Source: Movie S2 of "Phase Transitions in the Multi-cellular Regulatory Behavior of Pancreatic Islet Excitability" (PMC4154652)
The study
The authors ask how electrical coupling between beta-cells shapes the activity of a whole pancreatic islet when some of its cells cannot be excited. They use islets isolated from mice in which tamoxifen switches on, in a variable share of beta-cells, an over-active (ATP-insensitive) KATP channel subunit, Kir6.2[ΔN30,K185Q], co-expressed with GFP. Cells expressing it are treated as inexcitable.

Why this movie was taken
It is one of a series of islets with increasing shares of mutant cells; this one has a low share (below about 15% by GFP). The islet is loaded with the calcium dye FuraRed, shown in grey; the dye gets dimmer when intracellular calcium rises. It was held in a microfluidic device at 37°C, in 20 mM glucose, and imaged by spinning-disk confocal microscopy (40× objective) at 1 frame per second. The movie is said to play at ×20 speed. There is one panel, with no printed clock or scale bar. GFP is not shown as a separate colour, so mutant cells are not marked.

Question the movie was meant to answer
Does calcium in the islet's cells change over time at high glucose, and if so where and with what timing between cells?

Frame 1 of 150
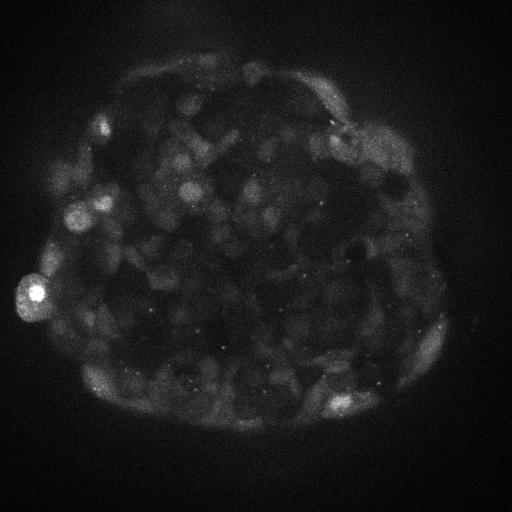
This mouse islet is a ball of endocrine cells, mostly beta-cells, which turn glucose into electrical activity. When glucose is metabolised, the ATP/ADP ratio rises and normally closes KATP channels. The membrane then depolarises, voltage-gated calcium channels open, and the incoming calcium triggers insulin release. In islets generally, connexin-36 gap junctions pass current between neighbouring beta-cells, so they tend to fire in bursts together. Here a minority carry KATP channels that ATP cannot close. Those cells should hold their membrane near rest and draw depolarising current from their neighbours, so the test is whether the excitable majority can still fire, and in step.

At 20 mM glucose, normal beta-cells should be strongly driven, but one frame cannot show whether calcium is high or low. FuraRed dims as calcium rises, yet the dim interior could equally reflect poor dye penetration, since several cells along the islet's edge are much brighter. The flattened edge cells may be lining or non-endocrine cells, and the rounded, very bright cell protruding from the margin, with its intense compact core, is probably damaged. Mutant cells cannot be picked out. The informative sign will be dimming and recovery within the same cells over time.

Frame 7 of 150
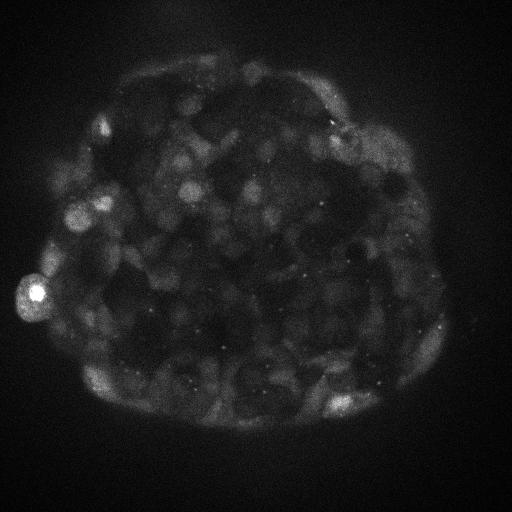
Many of the islet's cells are lowering their calcium together, so an active phase is probably just ending. Within the first six or seven seconds, taking one frame per second, FuraRed brightens by about 10% in cells along the protruding cell's side, around the dark polygonal profile there and in parts of the deep interior. The protruding, probably damaged cell and the bright crescent at the edge beyond the bright inner group stay nearly level, so brighter illumination is not the cause. As KATP channels and other potassium channels repolarise the membrane, calcium channels close and pumps clear the cytosol over seconds.

Cells on the margin opposite the protruding cell are already bright and hardly change, so they had probably repolarised earlier. The flattened cells on the protruding cell's side brighten too, which suggests that they are responsive endocrine cells rather than inert lining.

A shared recovery in separate cells is what gap-junction coupling would produce. It also means the mutant minority has not kept the islet silent throughout, since calcium must have been raised before it could fall. One recovery cannot yet show a rhythm.

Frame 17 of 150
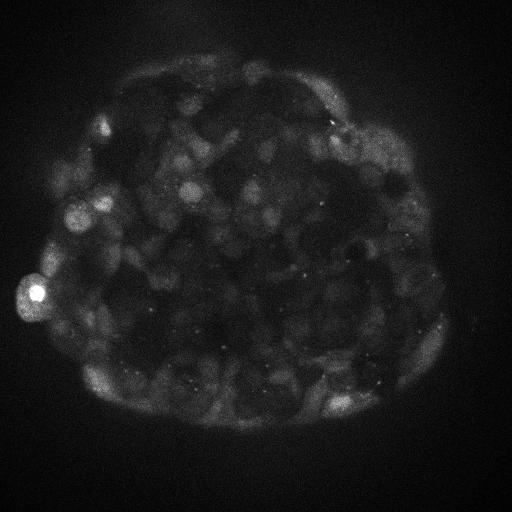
Calcium is rising in the islet's beta-cells, and the rise starts in one region. Cells on the margin opposite the protruding cell lose up to about a quarter of their FuraRed over these ten seconds, passing half of their fall near 13 s. The deep cells beside them and in the middle of the islet follow near 15 s. Cells on the protruding cell's side have hardly changed by the end, and those around and beyond the bright inner group are only starting to fade. The protruding cell itself stays level, and bleaching could not pick out cells in this order.

The marginal cells therefore look like early depolarisers, opening calcium channels first and passing current to their neighbours through gap junctions. In other mouse islets, calcium oscillations spread as waves (PMC3554663), often from cells at the periphery (PMC11820133). Here the early cells ramp down slowly, so a locally generated rise could also contribute.

After the shared calcium fall just before, this is the next active phase starting. Whether it reaches the rest of the islet will show how well coupling survives among the unmarked mutants.

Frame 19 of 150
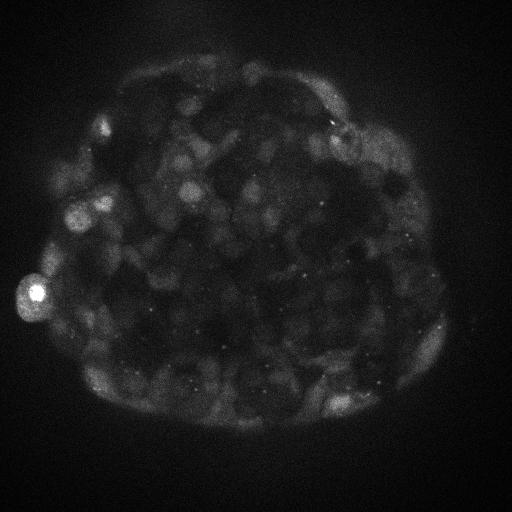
The calcium rise now sweeps through the rest of the islet. In about two seconds FuraRed drops by roughly 10% in the flattened cells on the protruding cell's side and in cells around the dark polygonal profile, and by a few per cent in and around the bright inner group. The margin opposite the protruding cell, which rose first, is already near its lowest signal and stays there. The protruding cell does not change.

Such an abrupt fade in separate parts of the islet fits gap-junction current bringing the remaining beta-cells to threshold, so that their calcium channels open almost together. It follows the early margin by about four seconds. That is longer than the one- to two-second lags reported between regions of other islets (PMC3554663).

The flattened marginal cell that fades is taking part, so it is probably an endocrine cell rather than passive lining. At this moment the low share of mutants does not stop excitation from crossing the islet, although the mutants are unmarked and individual silent cells could be missed.

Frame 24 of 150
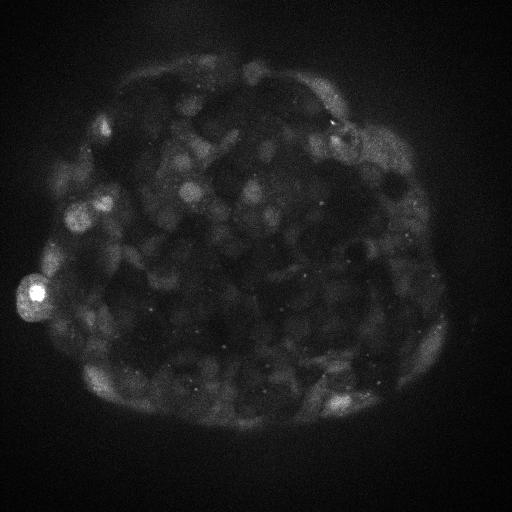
Calcium is falling again across much of the islet, so the active phase has lasted only a few seconds in many cells. Over about five seconds FuraRed recovers by 10 to 20% in cells on the margin opposite the protruding cell, by about 10% in the flattened cells and polygon surrounds on the protruding cell's side, and slightly in the bright inner group. The small bright cell beside the round dark profile and some central cells recover more slowly.

Calcium channels are closing as the membranes repolarise, and pumps and exchangers are clearing the cytosol. The recovery of the same cells that had just dimmed rules out bleaching as the main cause. The protruding cell stays level, which argues against illumination.

The margin that raised its calcium first is also among the first to lower it, as expected if it leads both phases. Together with the calcium fall at the start of the movie, this fits repeated bursting, although one complete rise and fall does not yet give a period.

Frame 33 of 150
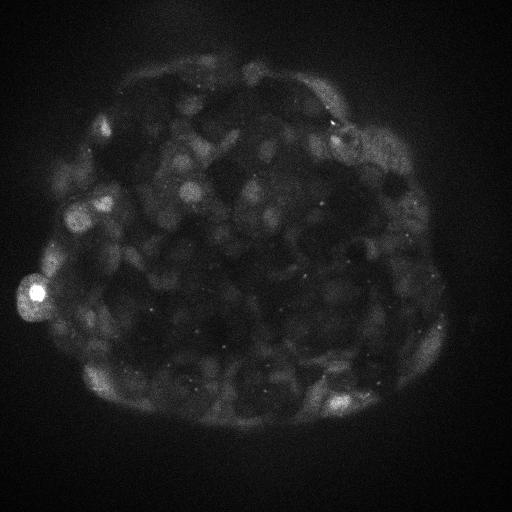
Most of the islet's beta-cells complete their recovery and then sit in a low-calcium phase. FuraRed keeps brightening until about 27 to 30 s, including the slower small bright cell beside the round dark profile and the central cells, and then largely holds. The protruding cell does not take part.

In this silent phase the membrane is repolarised, calcium channels are mostly shut and calcium has been pumped back towards its resting level. Even at 20 mM glucose, beta-cells in other islets alternate like this, because slow changes in calcium, metabolism and potassium conductance end each burst and then let the next one start.

The dark polygonal profile brightens more than most, so it contains some responsive dye and is not simply empty space. By the end, some cells on the margin opposite the protruding cell and one round bright core in the inner group are fading slightly, so a new rise may be beginning there. The rest of the islet has not yet followed.

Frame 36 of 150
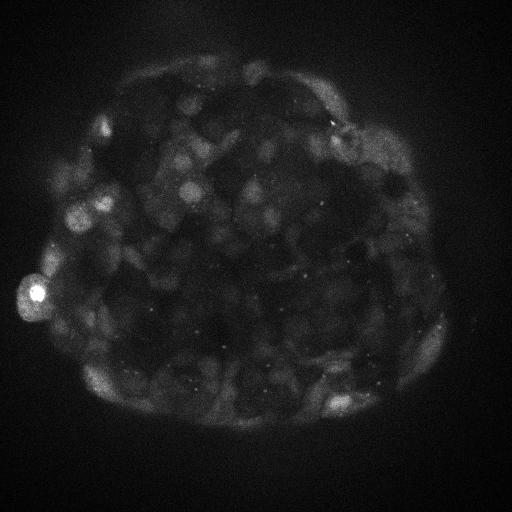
A new calcium rise is starting at the same margin as before. Within three seconds FuraRed falls by 10 to 20% in the cells opposite the protruding cell and in the elongated and bright cells on the adjoining margin. The small bright cell beside the round dark profile fades by only about 5%, and the surrounds of the bright inner group are just beginning to fade. Cells on the protruding cell's side hold their level, as does the protruding cell itself.

The order repeats that of the previous rise, about twenty seconds earlier. Beta-cells in this margin are probably the most excitable or the fastest to recover, so they depolarise first and pull their neighbours along through gap junctions.

Several outlines look sharper or fainter here. That is expected when adjacent cells change brightness at different times, and does not by itself need a focus shift. A small focus contribution cannot be excluded, but it would not choose the same leading region twice.

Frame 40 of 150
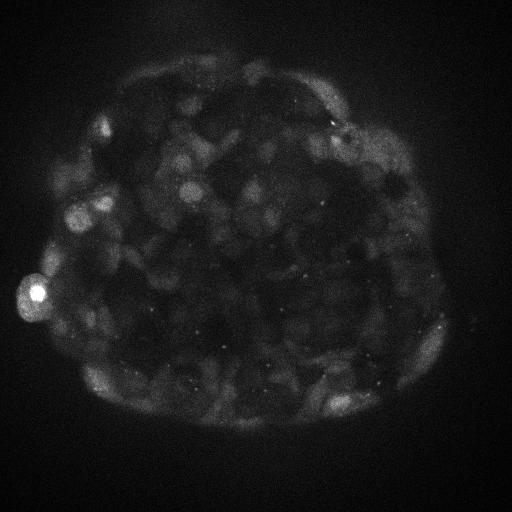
The calcium rise now involves most of the islet. Over about four seconds FuraRed falls by roughly 10% in the flattened and elongated cells on the protruding cell's side, in cells around the dark polygonal profile and at the far margin beyond the bright inner group. Deep cells and the small bright cell beside the round dark profile fall by about 15%. The dark polygonal profile darkens too. The margin opposite the protruding cell, which led, continues to its own minimum.

This is a shared burst: voltage-gated calcium channels open across coupled beta-cells within a few seconds of the leading margin. The protruding, probably damaged cell and the bright crescent at the edge beyond the bright inner group stay level, so the fading is neither a loss of illumination nor bleaching.

The flattened cells on the protruding cell's side have now dimmed in both rises, so they behave like excitable endocrine cells. Two rises about twenty seconds apart are enough to suggest a rhythm, in which the low share of mutant cells is being carried along or bypassed.

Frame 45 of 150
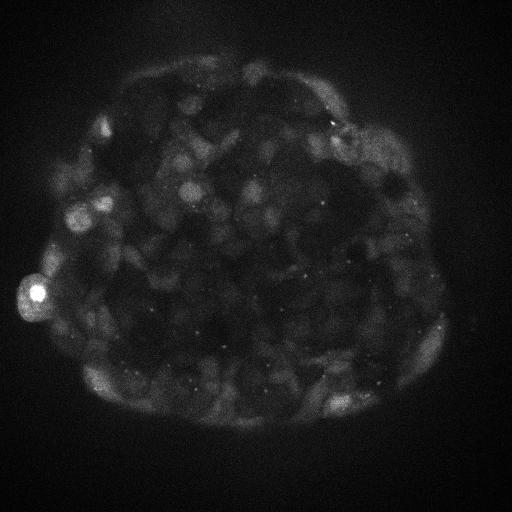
The islet's beta-cells reach their calcium peak and begin lowering it together. FuraRed is lowest at about 41 s and then recovers over the next few seconds. By the end it has regained about 20% in cells on the margin opposite the protruding cell, and 5 to 15% around the dark polygonal profile, beyond the bright inner group and in deep cells. The protruding cell stays level.

Membranes are repolarising, calcium channels are closing and pumps are clearing the cytosol. The leading margin again recovers first and most completely. The elongated and bright cells on the adjoining margin have not recovered, and the small bright cell beside the round dark profile has only begun to. These cells may stay depolarised longer or clear calcium more slowly.

The lowest signal comes about 22 seconds after the previous one, in the same cells. That repetition makes an electrical oscillation much more likely than focus drift, which should not brighten and darken the same broad set of cells on this schedule.

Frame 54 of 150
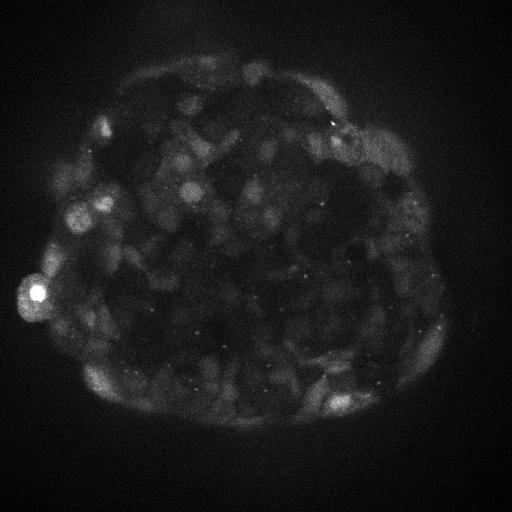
The islet completes its second recovery and passes through another low-calcium phase. FuraRed rises to about 49 s in most responsive cells and then holds or drifts slightly down. The elongated and bright cells on the margin next to the leading one catch up last, gaining about 20% only after 49 s. Cells on the protruding cell's side are back to their earlier bright level, while the protruding cell is unchanged.

The late cells show that coupled beta-cells do not all end a burst together. A cell that is more depolarised, or has slower extrusion, keeps its calcium raised while its neighbours are already silent. This is a difference in timing, not a failure to respond.

By the end, some cells in the leading margin and one round bright core in the inner group are already fading. As in the previous cycle, these are probably the first signs of renewed depolarisation, before the rest of the islet is recruited.

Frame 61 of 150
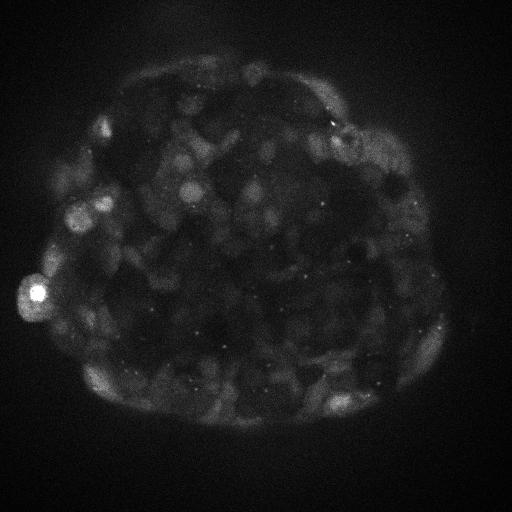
Calcium rises again across most of the islet, the third rise seen. FuraRed falls by about 20% in the leading margin opposite the protruding cell, passing half of its fall near 55 s, and in the small bright cell beside the round dark profile at about the same time. Cells on the protruding cell's side and beyond the bright inner group follow near 60 s, losing about 10%. The protruding cell and the bright crescent at the islet's edge stay nearly level.

The rise comes about 23 seconds after the previous one and follows the same route, from the early margin to the rest of the islet in about five seconds. Gap-junction current spreading from early depolarisers explains this well. A single shared signal reaching all cells at once would not give a consistent order.

One small group of cells near the margin, between the protruding cell and the elongated marginal cells, does the opposite and brightens. It may contain unresponsive or non-beta cells, but this alone does not identify mutants.

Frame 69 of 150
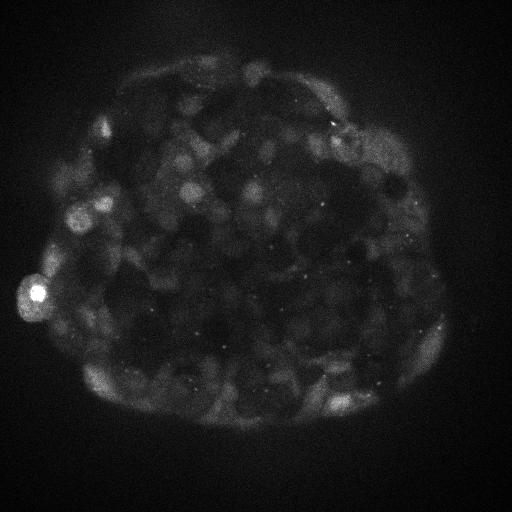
The beta-cells reach a calcium peak and then lower it together again. FuraRed is lowest at about 63 s and recovers within roughly five seconds. Cells beyond the bright inner group regain about 15%, and those on the protruding cell's side and around the dark polygonal profile about 10%. The elongated marginal cells, which were last to recover in the previous cycle, now recover promptly by about 20%. The protruding cell does not change.

The peak comes about 22 seconds after the one before. A steady interval, with both rise and recovery shared across the islet, is the expected signature of coupled bursting at high glucose.

Recovery is less complete in the leading margin and the small bright cell beside the round dark profile, which regain less than before. These cells may be staying slightly depolarised, although slow movement through the focal plane could also lower their signal. The inner group's cores brighten with their surrounds rather than staying steady.

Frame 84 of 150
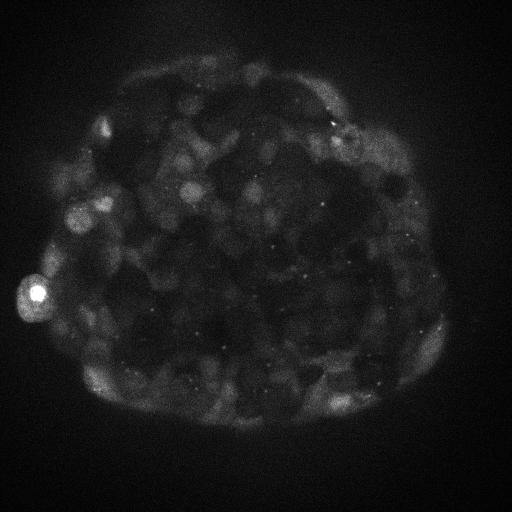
The islet passes through a low-calcium phase and then raises its calcium for the fourth time. FuraRed is brightest near 71 s and drifts down slowly over the next several seconds. The leading margin and the elongated cells beside it fade early, near 77 to 79 s. Cells on the protruding cell's side, around the bright inner group and beyond it then drop by 5 to 15%, passing half of their fall within about a second of 83 s. The protruding cell loses only about 1%.

The slow slide followed by a sharp shared drop suggests gradual depolarisation in early cells until the coupled network reaches threshold. Calcium channels then open widely and the burst becomes islet-wide.

The interval from the previous rise is again about 23 seconds. Some edge cells, including the bright crescent, also fade slowly through this stretch. That slower trend fits bleaching or focus drift, and it lies under the faster calcium change rather than explaining it.

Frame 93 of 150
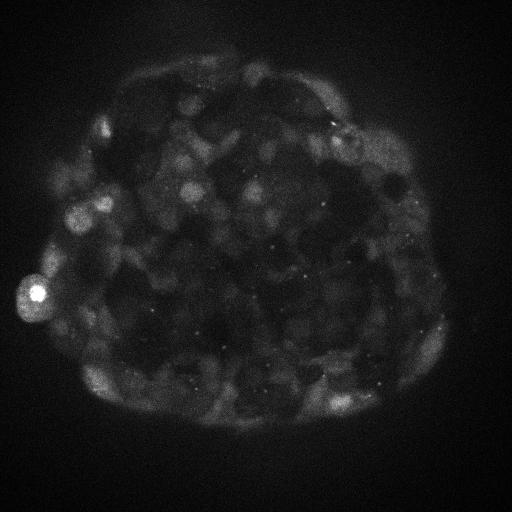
The islet's beta-cells end their burst and lower calcium together. FuraRed is lowest at about 86 s, holds for two or three seconds and then recovers by the end of the interval. The gain is 10 to 15% in the leading margin, in deep cells, on the protruding cell's side and beyond the bright inner group, and nearly 20% in the elongated marginal cells and one round bright inner core. The protruding cell stays level.

Repolarisation shared through gap junctions, followed by pumping of calcium out of the cytosol, accounts for the pace and extent. The dark profiles opposite the bright inner group look better outlined because the cells around them brighten, not because calcium enters them.

This low point follows the last by about 23 seconds, close to the two earlier intervals. The rhythm has therefore kept its timing over four peaks, despite the mutant minority. The broad edge cell group beyond the bright inner cells changes little, so not every cell takes part to the same degree.

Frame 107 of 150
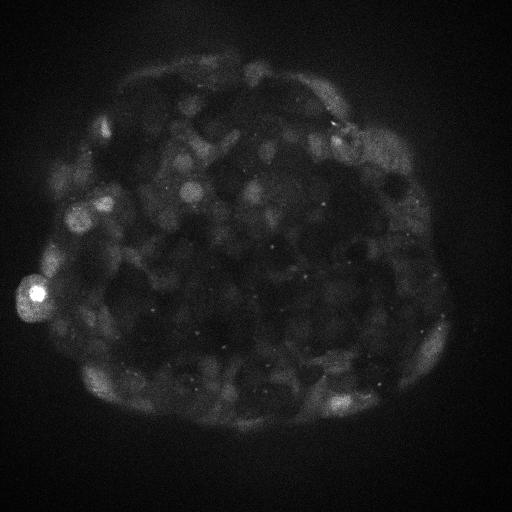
Calcium rises again late in this interval, but this time only in part of the islet. FuraRed stays high for about ten seconds. It then falls by up to a quarter in the elongated cells near the adjoining margin, and by about 10% in the leading margin opposite the protruding cell and in some central cells, mostly between 103 and 107 s. A group nearer the protruding cell along that margin falls as well. Cells beyond the bright inner group and the surrounds of the bright inner cells hold their level, and the protruding cell changes little. On the protruding cell's side, the elongated cells had already faded before 103 s, while neighbouring flattened cells dim only slightly.

The early region is therefore on time, about 22 seconds after the previous rise, but has not recruited the rest. Its current may be too weak to bring the far cells to threshold, perhaps because they are still recovering or because inexcitable cells lie between. The mutants are unmarked, so the second reason is a guess. The contrast between regions argues against a global imaging change.

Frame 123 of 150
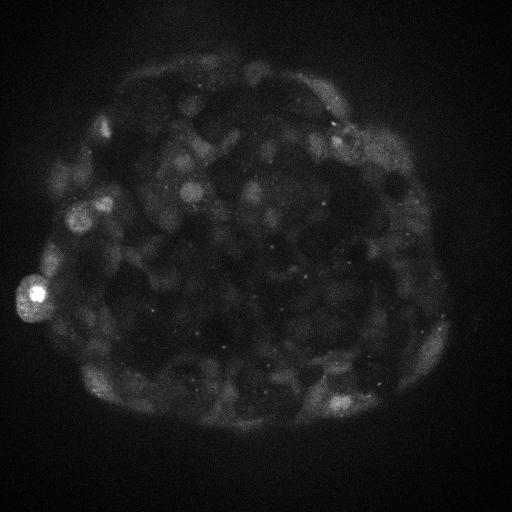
The regional calcium rise ends, and a new rise then takes the whole islet. In the leading margin, the central cells and the small bright cell beside the round dark profile, FuraRed is lowest near 109 to 113 s and recovers by about 119 s. From about 120 s it drops in cells around the dark polygonal profile, on the protruding cell's side and in and beyond the bright inner group, passing half of its fall close to 122 s in most of them.

The cells left out of the regional event now fire nearly together, after a long low-calcium rest of about 39 seconds between rises. They do not wait for the usual leading margin: the elongated cells beside it are still bright at the end. The origin of the rise has therefore shifted. In other islets, the region that starts the calcium wave also changes between oscillations (PMC11820133).

One round bright cell at the edge near the protruding cell dims alone by almost 20% at 116 to 118 s and recovers within about three seconds. That brief rise, out of step with its neighbours, suggests a poorly coupled or non-beta cell.

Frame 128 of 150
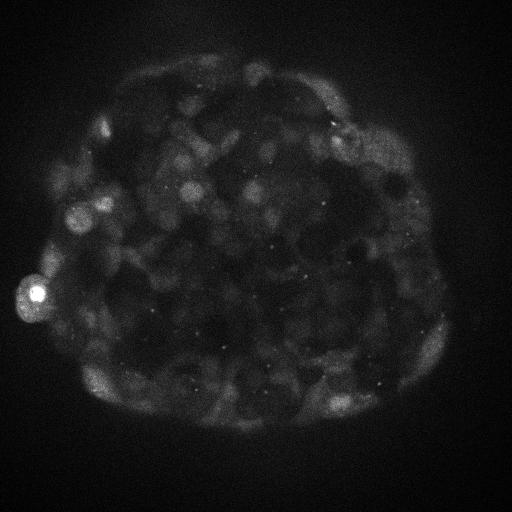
The islet-wide calcium rise peaks and begins to reverse. FuraRed is lowest at about 125 s. Cells beyond the bright inner group and around the dark polygonal profile then recover by 10 to 15%, and the flattened cells on the protruding cell's side begin to. The protruding cell stays level.

The small bright cell beside the round dark profile and the leading margin fade a few seconds late, by about 15 and 10%, and have only begun to recover by the end. The elongated marginal cells fade later still, by almost 20%, and remain dim. These are the regions that had just been through their own rise, so they may have been less ready to fire, and were recruited by current from the rest of the islet.

The usual order is thus reversed: the region that led earlier rises now follows. Both regions nevertheless end in the same burst, which shows that coupling can pull them back into step after one partial event.

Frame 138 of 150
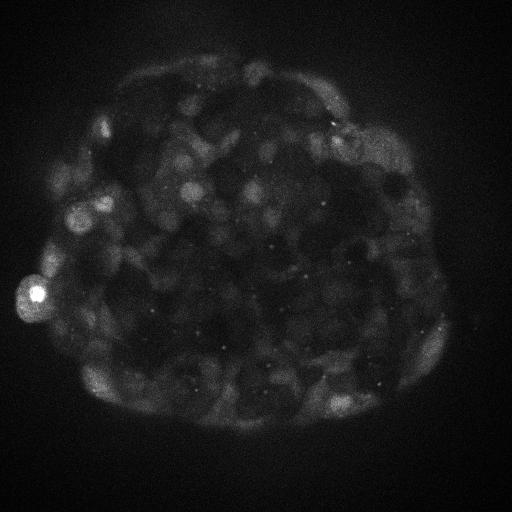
The islet finishes its recovery and returns to a low-calcium phase. FuraRed brightens until about 133 s, by some 10 to 15% in the small bright cell beside the round dark profile, about 10% in the flattened cells on the protruding cell's side, and 5% or so in the leading margin and central cells. The round bright cores in the inner group brighten as well. The protruding cell stays level, which argues against a change in illumination.

Most beta-cells have repolarised and cleared their calcium. The leading margin and the centre have recovered on a similar schedule to the rest, so the two regions look resynchronised. The elongated and bright cells on the margin beside the leading one stay dim. They may be holding raised calcium, or may have moved slightly through the focal plane.

After 133 s the average signal slides down by a small amount without a sharp drop. In earlier cycles a slow slide came before the shared rise, but no burst has started by the end of this interval.

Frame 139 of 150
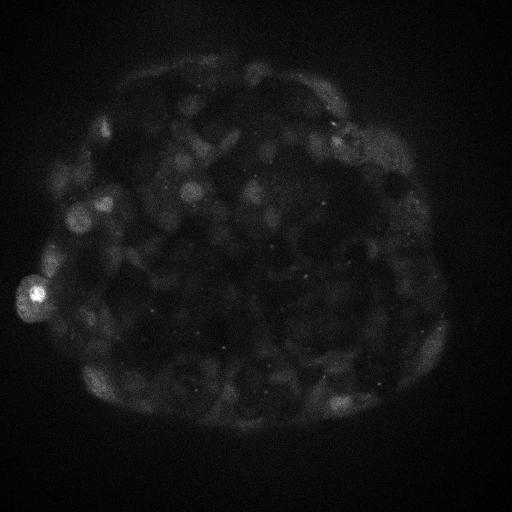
The islet's beta-cells show no calcium change that can be separated from a drop in overall signal during this second. FuraRed falls by about a quarter almost everywhere at once: in the dim interior, in the round bright cores and flattened edge cells, and in the protruding, probably damaged cell, including its intense core. The empty background darkens in the same proportion. A burst shared through gap junctions could depolarise coupled beta-cells within about a second, but could not darken a damaged cell and cell-free space to the same degree. Cell outlines barely move, so a focus shift is unlikely, and bleaching would be slower; a brief dip in illumination or detection is the better explanation.

The shared calcium rises seen earlier differ in every respect: they take several seconds, reach only 5 to 25% in responsive cells and leave the protruding cell level. A real calcium rise could still be hidden beneath this dip. It would gain support if the protruding and edge cells regained their signal while the inner beta-cells stayed dim.

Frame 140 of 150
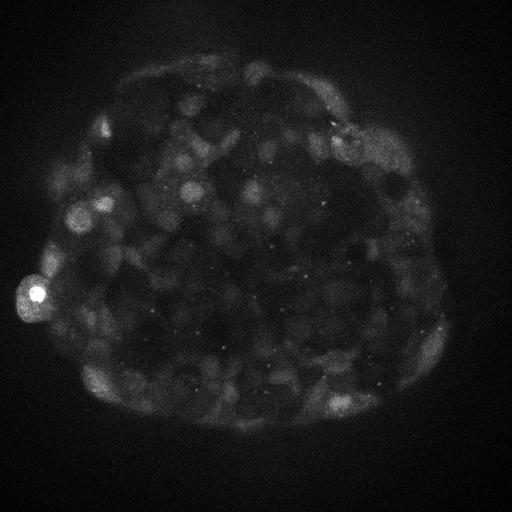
The islet's beta-cells make no calcium transition that can be separated from the overall signal coming back. Within this second FuraRed recovers almost everywhere: in the protruding, probably damaged cell and its intense core, the flattened edge cells, the round bright cores and the dim interior, with outlines barely moving. Coupled beta-cells repolarising together could brighten within seconds, but that would not restore a damaged cell and the background in the same step. This one-frame dip and return confirms the earlier reading of a brief loss of illumination or detection, not a burst.

Inner cells regain the level they had before the dip, along with the edge cells, so the islet is still in the low-calcium phase that followed its last shared burst. A small rise could still lie within the noise. The dark profiles opposite the bright group stand out again because their surroundings have brightened, which need not mean calcium entry.

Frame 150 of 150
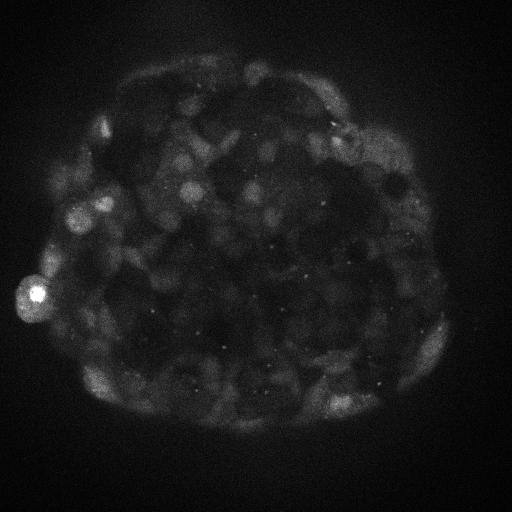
A new calcium rise is starting in the leading margin and is still regional when the movie ends. FuraRed falls by about 15% in the cells opposite the protruding cell, passing half of its fall near 147 s. The centre and the small bright cell beside the round dark profile begin to drop only in the last two or three seconds. Cells on the protruding cell's side and beyond the bright inner group have changed by only 2 or 3%, and the protruding cell stays level.

The margin that began most earlier rises is therefore leading again, about 25 seconds after the last shared one. Its cells are opening calcium channels first, and the fade in their nearest neighbours is what spreading gap-junction current would produce. Whether this rise crosses the islet or stays local cannot be known from here.

By this point the islet has shown repeated shared rises and falls of calcium. The unmarked minority of mutant cells has not silenced it, though nothing in the frames shows which cells they are or whether they shaped the one partial event.

